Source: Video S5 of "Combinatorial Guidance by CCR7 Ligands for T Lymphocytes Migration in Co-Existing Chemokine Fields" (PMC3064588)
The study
The authors place activated human peripheral blood T cells in a fibronectin-coated microfluidic channel, set up gradients or uniform fields of CCL19 and CCL21, which share the receptor CCR7, and track how the cells move. They compare the tracks with a mathematical model.

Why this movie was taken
Both chemokines are made in the T cell zone of lymph nodes, where uniform fields of both are expected. Here 5 nM CCL19 and 100 nM CCL21 are infused through both inlets, so both are uniform across the channel; the coloured side bars only name the chemokines. Transmitted-light time-lapse without a fluorescent cell marker, recorded at 6 frames per min; the printed clock runs from 0 to 36 min. The arrow shows medium flow, right to left. Scale bar 100 µm. The final view shows drawn cell tracks: red for cells moving upward, green for cells moving downward, according to the printed key.

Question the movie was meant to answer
How do T cells move, and in which directions, when both chemokines are present at uniform concentration?

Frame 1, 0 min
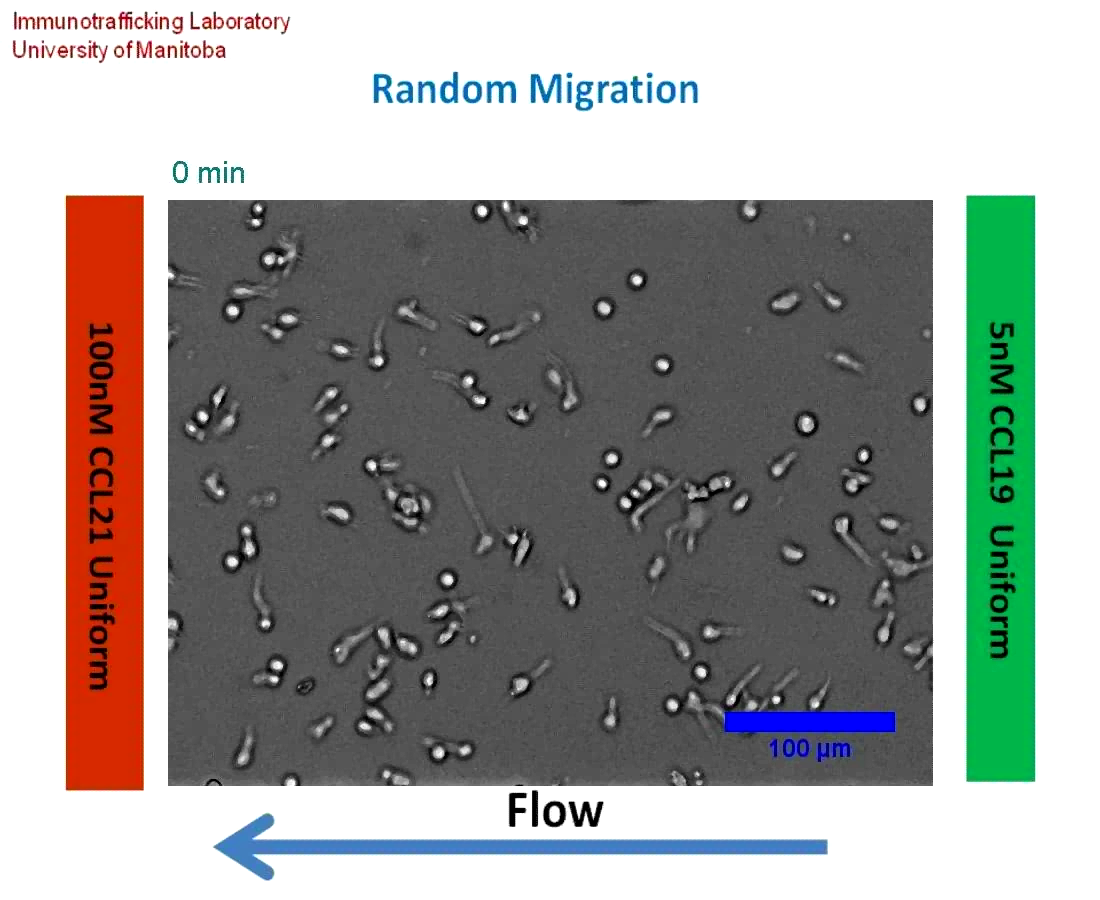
Activated human T cells sit on fibronectin, which their integrins can grip, in a bath of CCL19 and CCL21. Both ligands signal through CCR7, a Gi-coupled receptor. In T cells generally, CCR7 signalling promotes actin assembly at a leading edge and supports integrin adhesion, while myosin contraction pulls in the rear, or uropod. A gradient can bias where the front forms. Here both ligands are uniform, so the receptor should report that chemokine is present but not where it comes from. The experiment asks whether the cells still crawl and whether any shared direction remains. CCL19 is also known to desensitise and internalise CCR7 more strongly than CCL21, so the mixture could tune responsiveness over time. Flow is the one imposed directional cue left.

Many cells are already polarised, with a compact, refractile body and a thinner extension, the longest spanning roughly 40–50 µm. Their long axes point many ways and do not line up with the flow, as expected if each cell sets its own axis. Others remain round, about 10 µm across, and are probably unpolarised or weakly attached; some cells touch in small clusters. A still image cannot show which end leads, because a flat extension could be a lamella or a stretched tail, nor whether any cell is moving.

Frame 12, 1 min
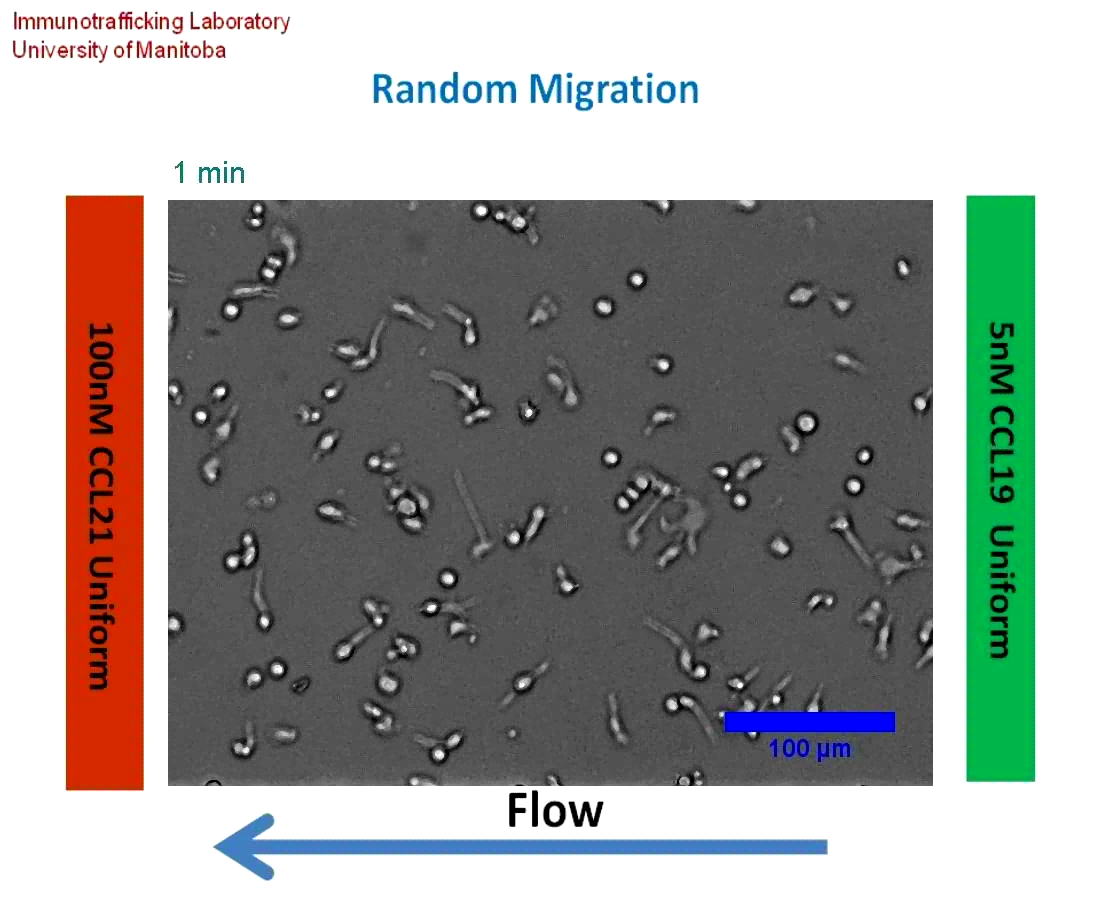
The polarised T cells are crawling, so a uniform mixture of the two ligands is compatible with active motility. In one to two minutes, a short cell low in the field travels about 20 µm downstream, while a cell near the upper right advances roughly 10 µm upstream. An elongated cell near the centre pulls away from its round neighbour, also partly against the flow. Movement in opposing directions argues against simple drag; probably each cell maintains its own actin-rich front and contractile rear.

Polarity and speed differ between cells. The cell with the longest extension barely advances, perhaps because part of it remains tightly adherent. Another, which had one obvious extension, now has a second at the opposite end, suggesting a competing protrusion.

Several isolated round cells hold position despite flow, so these are attached firmly enough to resist it, rather than loose as I suggested. This interval is too short to judge population bias or CCR7 desensitisation.

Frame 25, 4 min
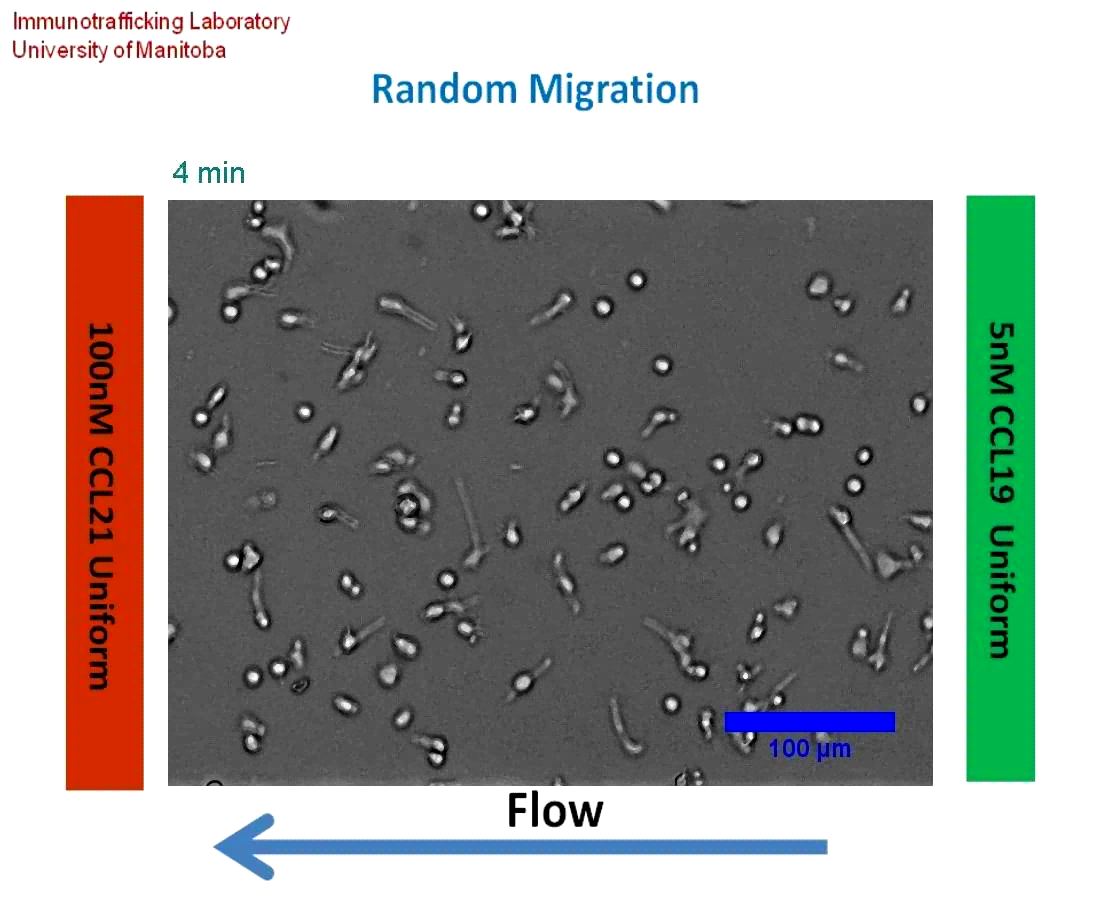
The motile T cells keep crawling on independently set axes. The elongated cell that left its round neighbour travels another 25 µm or so obliquely upstream, roughly 10 µm/min and without an obvious reversal. Right of it, a stretched cell lets go of the central group at its thin end and draws in that extension, while its body moves only about 12 µm downstream and becomes compact. Uniform ligand thus coexists with persistence over minutes, probably because an established actin front and contractile rear reinforce each other.

Polarity is also being remodelled in place. The cell that had opposing extensions now keeps one clear one, on its upstream side, yet hardly advances; a compact cell below the centre elongates late in the interval. The broad, flat cell in the group shrinks its spread area, probably by losing adhesion or contracting.

The longest cell remains nearly stationary, and many isolated round cells stay put, so CCR7 ligand alone does not mobilise every cell. No shared direction is evident yet.

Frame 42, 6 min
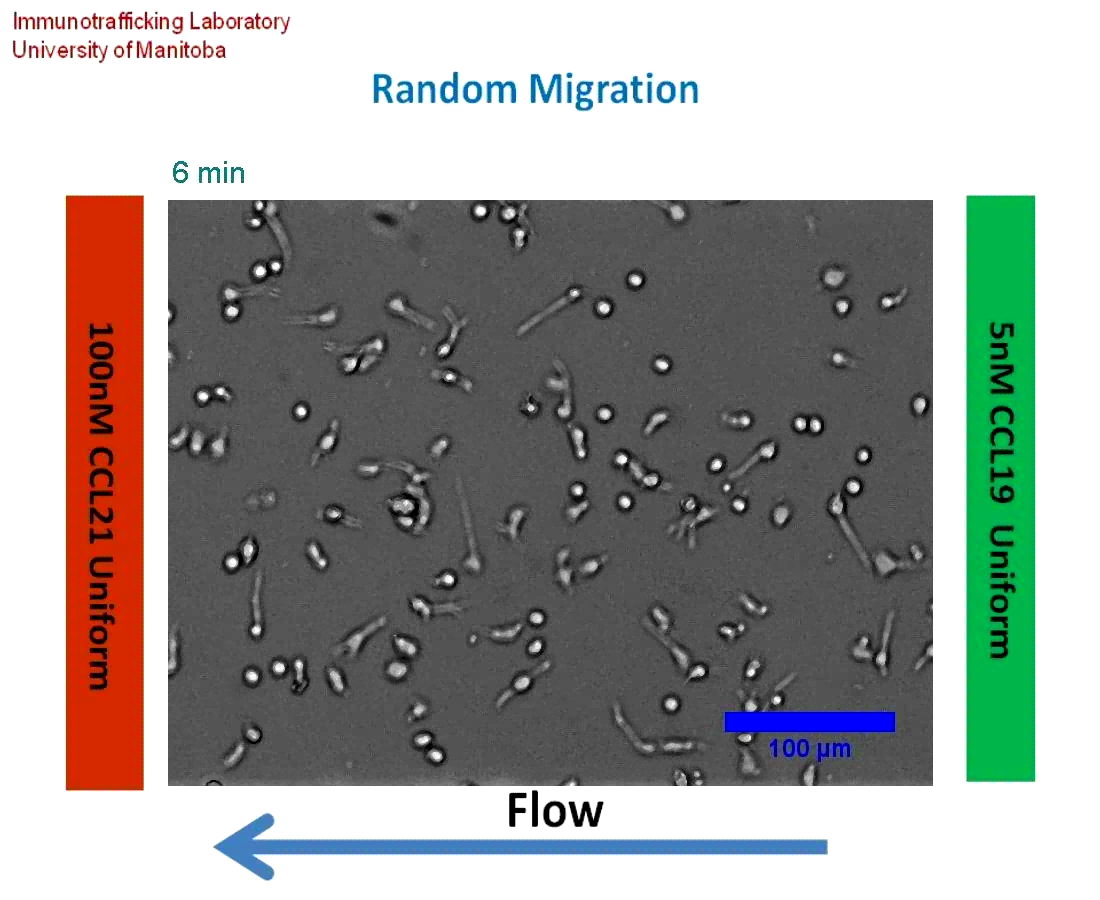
The crawling T cells now show which end leads: in several, the compact refractile body goes first and a thin, often forked tail trails behind. In the clearest case, a cell across the flow from the paired cells at upper left advances about 20 µm against the flow and draws out a long tail. Its rear probably stays bound to fibronectin through integrins while a short actin front pulls the body on, so slow rear release would account for the stretching.

Headings remain mixed. Near the centre, one elongated cell crosses the flow by about 35 µm (roughly 12 µm/min) while its neighbour moves about 25 µm downstream. Low in the field, a second cell crawls nearly 20 µm downstream until it abuts the leading foot of a curved cell, so the two together look like one long body.

A few round cells appear in previously empty spots, probably carried in by flow and settling. The longest cell still holds its place, so uniform CCR7 ligand does not equalise motility.

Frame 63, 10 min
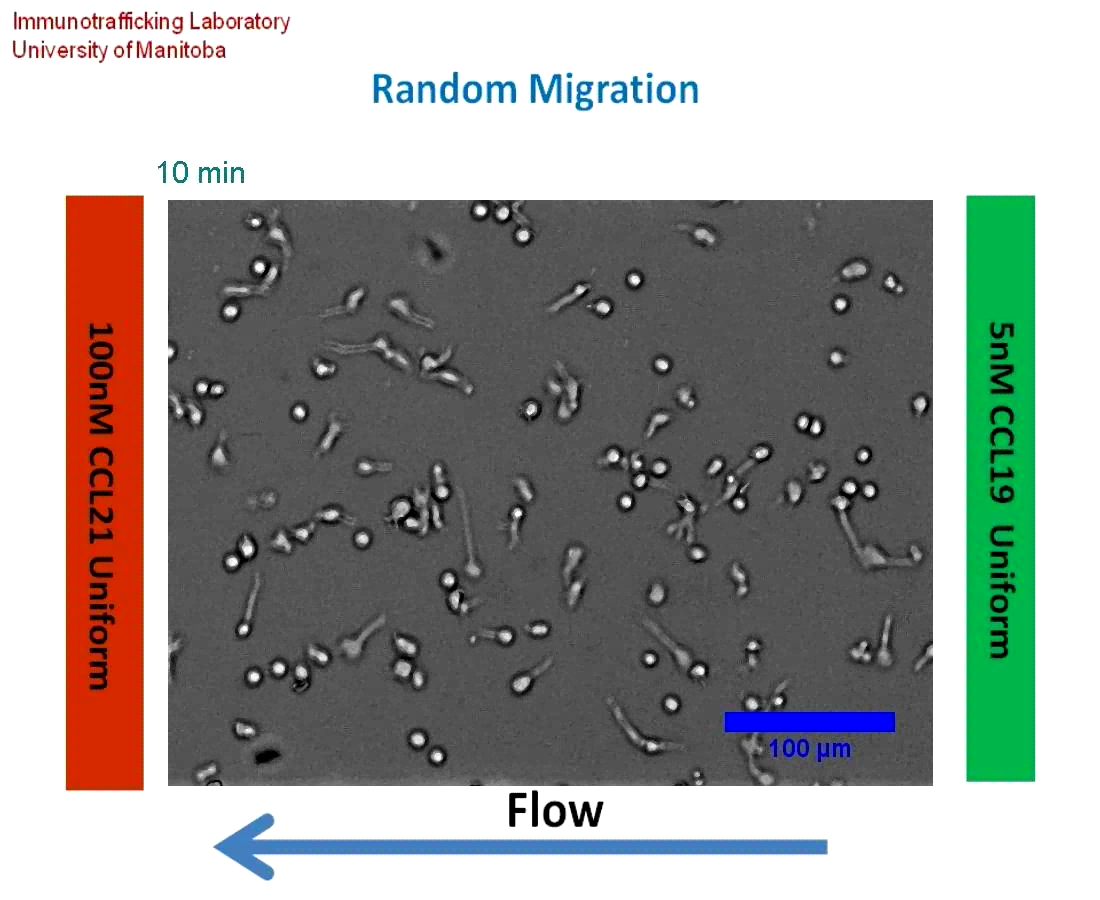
The T cells are still migrating independently, and several now show that a stuck rear can be released in a sudden step. The elongated cell beside a round neighbour at upper centre shortens by roughly 15–20 µm, mostly within about a minute, while its compact end stays nearly in place. Myosin contraction and integrin detachment probably draw in such tails. By contrast, the paired cells at upper left part: one moves obliquely upstream trailing a forked tail, while the other rounds up and shifts downstream.

Headings stay mixed. At the downstream edge, two neighbours cross the flow by nearly 20 µm while a third does not follow; near the upper right, a flat cell elongates and advances upstream. Near the centre, another travels about 30 µm, first downstream and then across the flow.

Round shape is not a fixed state, since one cell of a round pair at upper left elongates late on. Low in the field, the cell that met the curved cell becomes compact, presses closer to its foot and trails a thin upstream tail. The longest cell remains stretched in place.

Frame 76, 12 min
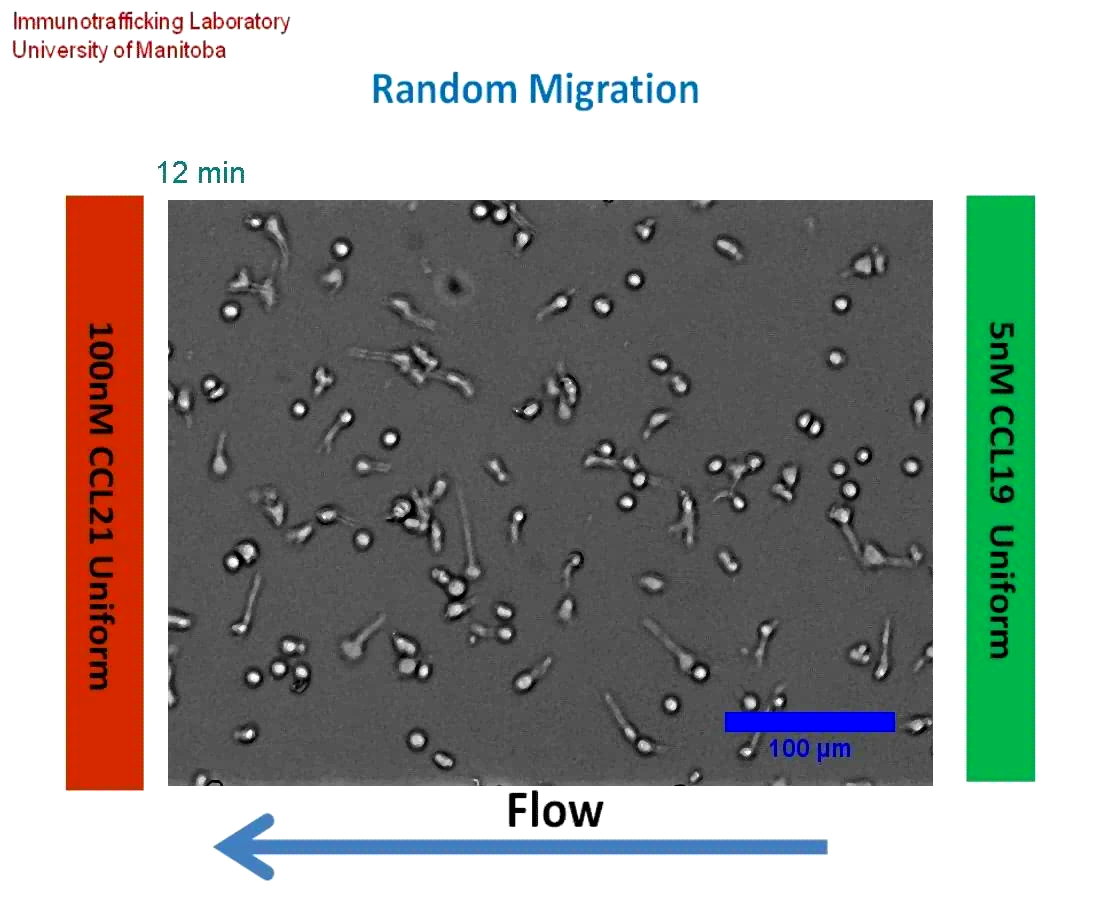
The T cells are still crawling on separate headings, and this interval shows a front being reorganised within a migrating cell. Left of centre, one cell spreads its leading end into a broad, two-sided fan, then narrows it within about a minute onto the upstream side and draws out a thin tail. Probably two actin-rich protrusions competed and one won, without any chemokine gradient; the cell's long axis hardly changes.

The fork-tailed cell at upper left moves another 14 µm or so obliquely upstream, and its tail tip follows by a similar distance, so rear adhesions are releasing as the body advances. It now abuts the cell ahead. Its former neighbour, which had rounded up, extends lobes again, so rounding was reversible there. In the middle of the field, another cell travels about 24 µm obliquely downstream.

Low in the field, the curved cell straightens while the cell at its foot rounds up against it. New isolated round cells probably arrived with the flow, while the stretched, stationary cell near the centre still holds its place.

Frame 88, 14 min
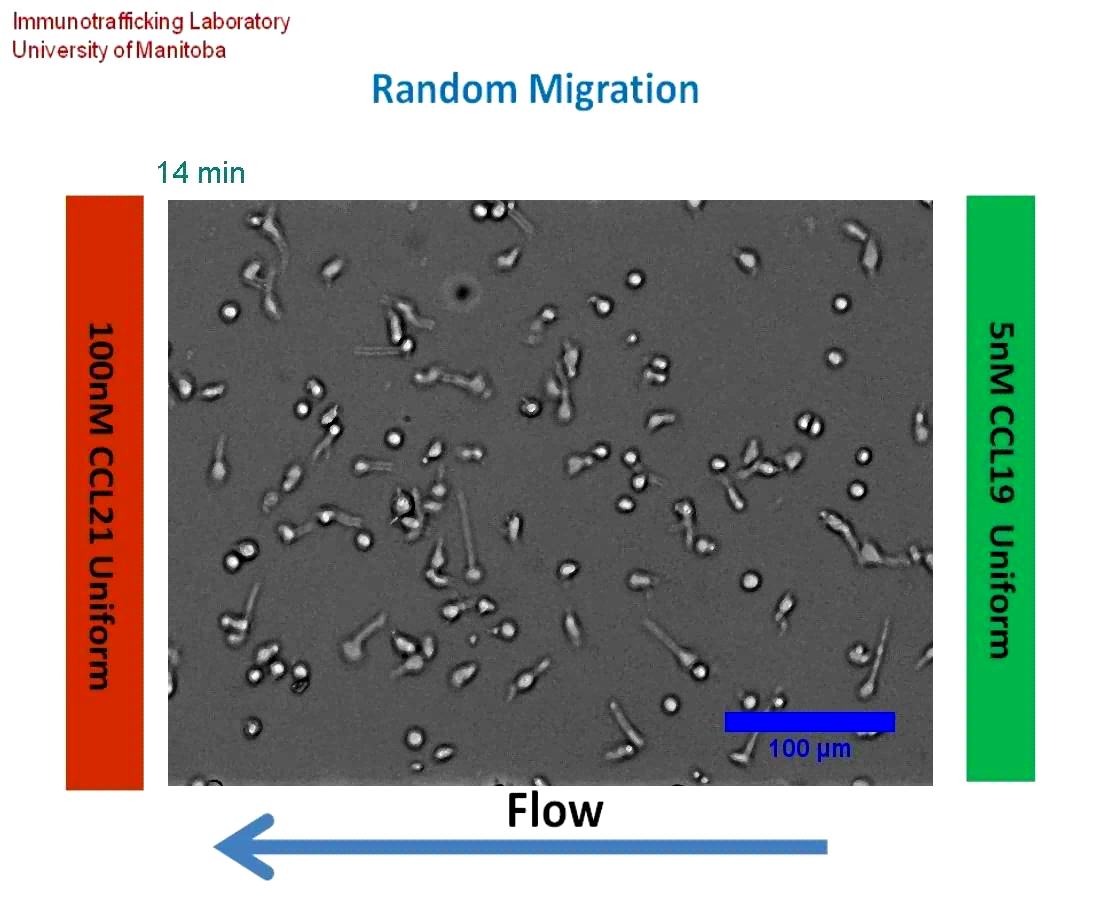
The T cells keep migrating without a shared heading, and one now shows strong persistence against the flow. Entering at the downstream edge, it crawls about 27 µm almost straight upstream (roughly 13 µm/min) and then stops against a long-tailed neighbour; its advance probably reflects a stable actin front rather than sensing a gradient. The left-of-centre cell that had reorganised its front does not go on: it rounds up and slips back about 10 µm toward its bound tail, so winning the competition between protrusions did not secure a lasting heading. Another cell left of centre meanwhile crawls about 25 µm obliquely upstream.

Contacts are brief for some cells. In the upper-centre knot, cells move apart across the flow, while a long thin tail stays fixed to the fibronectin. Low in the field, the round cell pressed against a tailed neighbour pushes out a new foot on its downstream side, away from the direction it came from along the contact.

Below the centre, a curved cell quickly withdraws its tail and rounds up. One round cell at upper left disappears abruptly, probably carried off by flow, so not all round cells are firmly attached. The longest cell remains anchored.

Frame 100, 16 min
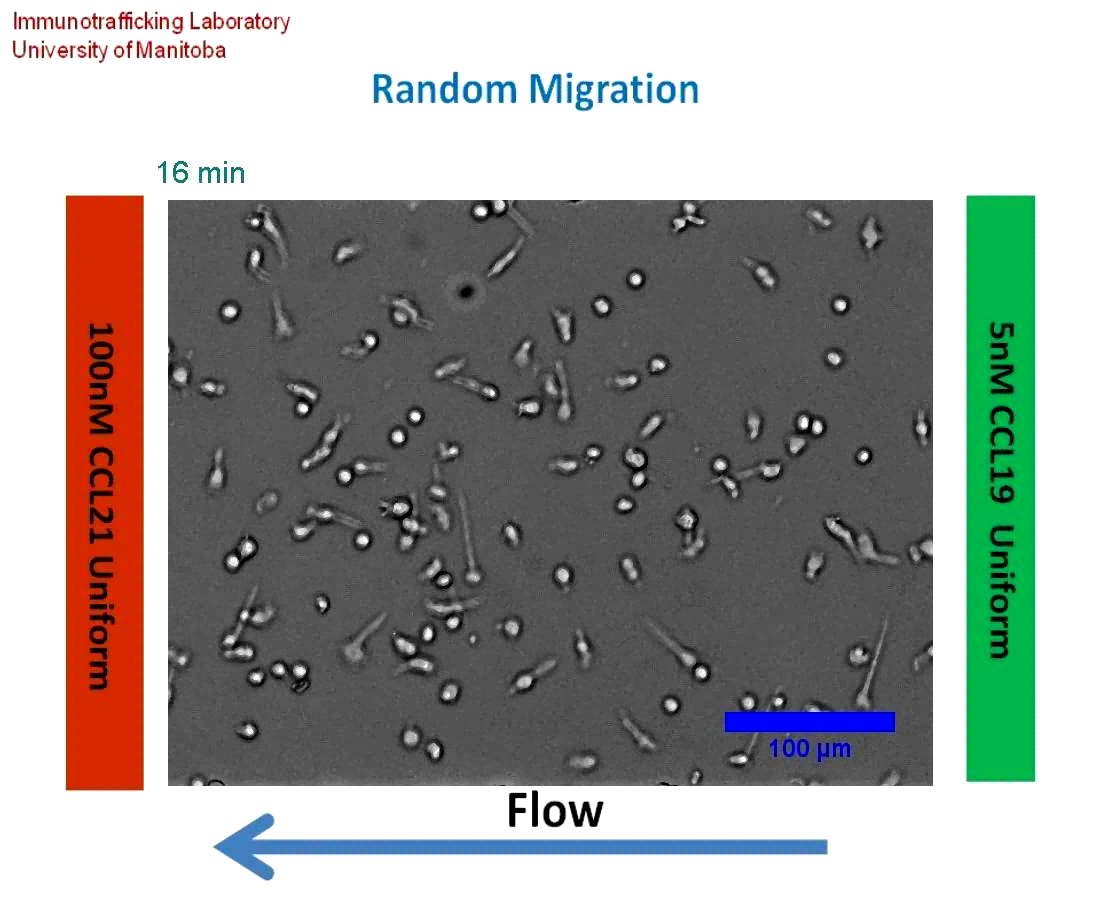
The T cells continue to crawl on separate headings, with no common direction at constant CCR7 stimulation. In the right half of the field, one compact cell travels about 30 µm obliquely upstream (roughly 15 µm/min), while near the centre another moves about 15 µm downstream, bending its tail behind it.

Adhesion shapes these movements. In the upper-centre knot, the round body with the long strand moves some 20 µm downstream along the strand, which shortens. The strand may be a stuck tail contracting and pulling the body back, or an attached front drawing it forward, so which end leads is uncertain. At lower right, a cell stretches further while its tail tip stays bound.

Some contacts break: a dumbbell-like form above the centre resolves into two probable cells. Low in the field, the cell with the new downstream foot leaves its tailed neighbour and travels about 25 µm downstream, while that neighbour draws in its strand. The longest cell remains anchored.

